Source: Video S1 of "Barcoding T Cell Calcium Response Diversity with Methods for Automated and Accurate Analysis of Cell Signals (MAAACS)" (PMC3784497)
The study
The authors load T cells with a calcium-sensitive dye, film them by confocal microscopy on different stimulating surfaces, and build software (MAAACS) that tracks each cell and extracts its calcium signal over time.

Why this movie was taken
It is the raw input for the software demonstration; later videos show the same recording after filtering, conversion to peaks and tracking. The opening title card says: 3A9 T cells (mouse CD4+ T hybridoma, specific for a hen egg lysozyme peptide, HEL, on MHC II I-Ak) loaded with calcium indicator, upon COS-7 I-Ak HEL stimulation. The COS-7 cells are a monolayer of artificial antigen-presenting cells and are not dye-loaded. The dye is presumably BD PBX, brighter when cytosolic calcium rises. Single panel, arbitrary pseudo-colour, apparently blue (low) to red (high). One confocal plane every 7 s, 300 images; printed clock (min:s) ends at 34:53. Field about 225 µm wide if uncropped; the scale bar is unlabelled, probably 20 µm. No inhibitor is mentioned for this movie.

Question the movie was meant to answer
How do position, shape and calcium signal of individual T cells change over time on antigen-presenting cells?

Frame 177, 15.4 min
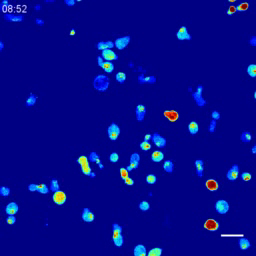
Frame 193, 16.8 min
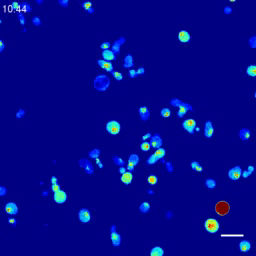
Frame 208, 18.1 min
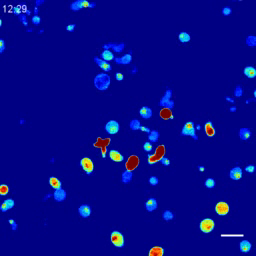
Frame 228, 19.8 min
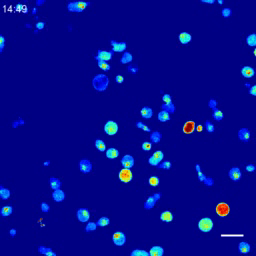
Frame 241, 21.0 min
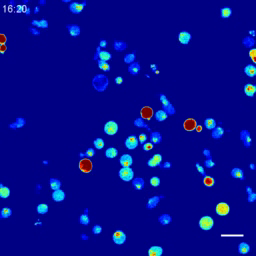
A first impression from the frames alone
One cell sinks to an unusually deep calcium trough shortly before its largest rises. In the sheets this cell is high at 09:34, moderate at 10:51, very dim at 12:15-12:29 and saturated at 13:32. It is moderate at 17:30-21:35, dim at 22:52 and saturated at 24:09. It then declines through 26:50 to its dimmest level at 29:10-29:31 and is saturated by 30:48 (30:20 in the notes). Three large rises therefore start from troughs below its usual resting level. The touching partner is not dim at those times, so a field-wide focus shift does not explain it. Inference: the cell may behave like a relaxation oscillator. Falling cytosolic calcium could reflect closed Orai channels and active pumping or store refilling, and could relieve calcium-dependent inhibition of Orai, setting up the next large response. The earlier test of 118 rises used the pre-rise level as its reference, so it would miss cells whose spikes start from a trough. Cell identity before about 12:00 is likely but not certain.

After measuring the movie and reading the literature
T cell calcium dips before its next surge
In one T cell touching a neighbour, the calcium signal fell well below that cell's usual level before each of three big surges, but two of its five deep dips were not followed directly by a big surge, and across the movie such dips mostly mark cells that are already firing repeatedly.

The tests this claim most needs, an independent movie and a z-stack or ratiometric dye, cannot be run. A third, comparison within bursting periods, was run and weakened the wider reading.

What is seen. The lower cell of the touching pair is easy to follow from about frame 193. Its usual level is about 116 on the 0-255 colour scale. It falls to 23 at 12:08 and then rises to 237; to 46 at 23:20, then 248; and to 52 near frame 357, then saturates. Two other deep troughs, 56 and 42, were followed by only 135 and 75. So three of five deep troughs run into a big rise. The lowest point of the last episode was at 28:35, earlier than first read.

Is it focus? The field does not dim. In the first trough the cell loses three quarters of its signal with its centre nearly fixed and its radius 6.3 then 6.1 pixels. In the later ones the disc shrinks and softens, and brightness correlates with radius, so shape or depth may contribute there.

Is the cell alone? No. Of 45 isolated spikes that came back down, 13 undershot their earlier minimum by over a quarter; ten of those 13 were soon followed by another rise, against ten of the other 32 (Fisher p=0.008). But 32 of 45 did not undershoot. Leaving the target out, 24 of 43 deep minima in 22 cells preceded a rise, against 97 of 306 shallow ones. Nineteen deep minima did not.

Cells that are already bursting have deep dips and frequent spikes anyway. Among minima shortly after a rise, deep beat shallow by 15 of 20 against 37 of 88, but within cells this is only p=0.055, and 0.18 or 0.69 once discs of stable size are required. Small subgroups outside bursts point the other way. A role for dip depth in setting up the next spike is therefore unproven.

The partner fires 4-8 frames before all four target rises, noticed after the fact; other close pairs show no such effect.

The source paper plots such troughs in example traces (Figures 2B and 3C) but the passages I retrieved do not discuss them, and Figures 5, 6 and 7 cannot show them. Clearance below resting calcium is already described for Jurkat T cells (PMC3776162), as are oscillators built on store depletion and delayed CRAC entry.

Conclusion: the dips are real in the pixels and probably calcium, a new example of known behaviour. Pumps, Orai inactivation and store refilling remain inference.

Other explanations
1. Bursting state (overlaps with the best explanation; the likeliest reason for the dip-to-spike link): cells in an active phase have both deeper dips and more spikes. The link loses significance when compared within bursts and with stable area.
2. Partial z-shift or rounding (about 25% as the main cause of the dimming). For: later troughs have smaller discs and softer edges; at the post-spike minimum of cells 4, 42, 48 and 38 (onset 308) area is 0.63-0.79 of pre-spike, and the granule also falls in several (ratios 0.68, 0.75, 0.90, 0.33). Against: trough 1 loses three quarters of the signal with centroid nearly fixed and radius 6.3 to 6.1 px at frame 205; pinhole 3 Airy units gives a thick slice. No z-stack exists to decide.
3. Neighbour-linked dimming (about 5%). For: all 4 target rises follow a partner rise by 4-8 frames (p=0.02, picked after looking). Against: target change at partner onsets p=0.18; derivative correlation p=0.06; in the field 62 pair-events within 16 px show median neighbour change 0; the dip at 343-350 has a quiet partner.
4. Identity swap (under 3% after frame 193).
5. Bleaching or repeated frames: rejected. Dips are local and reversible; the only near-repeats are frames 101 and 105, and Figure S1B shows little BD PBX bleaching.

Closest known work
PMC3776162 (opened, passages), nearest: a T-cell calcium model that describes clearance overshooting below baseline calcium after TCR stimulation in calcium-free medium, matching Jurkat data it cites from Bautista et al., and levels below resting in data cited from Quintana et al. Same: undershoot below rest in T cells. Different: one imposed transient, no following spike.
PMC10641176 (opened, passages): Jurkat oscillations from delayed interaction of ER depletion and CRAC activation, credited to Dolmetsch and Lewis. Same kind of oscillator. Different: no undershoot depth in the passages returned.
PMC11176111 (opened, passages): companion model, steep and delayed CRAC response; same difference.
PMC7229178 (not opened, search abstract only): ORAI channels, calcium-dependent inactivation and oscillations.
Left as new: only the count of undershoots during antigen-driven spiking of 3A9 cells in this movie (13 of 45 isolated spikes), and a tentative association with a following spike.

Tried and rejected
- Burst-matched test: the dip-to-spike link is not secure (p=0.055; 0.18 and 0.69 with area controls).
- Half-maximum radius from the core: confounded by the bright core; replaced in a check. There, in unsaturated frames after 225, brightness and rim-referenced radius still correlate (r=0.62), which favours some shape or z effect.
- Circular shifts on whole tracks: biased toward the claim; even so most of the 35 refiring cells were not significant.
- All-cell pre-rise rank: mean 0.40 over 44 cells, p=0.01, weak and partly biased.
- Average post-spike undershoot: small, ratio 0.92, p=0.025.
- Partner coupling and optical crosstalk: not supported in the field.
- Replication in S2, S3, S7: none independent.

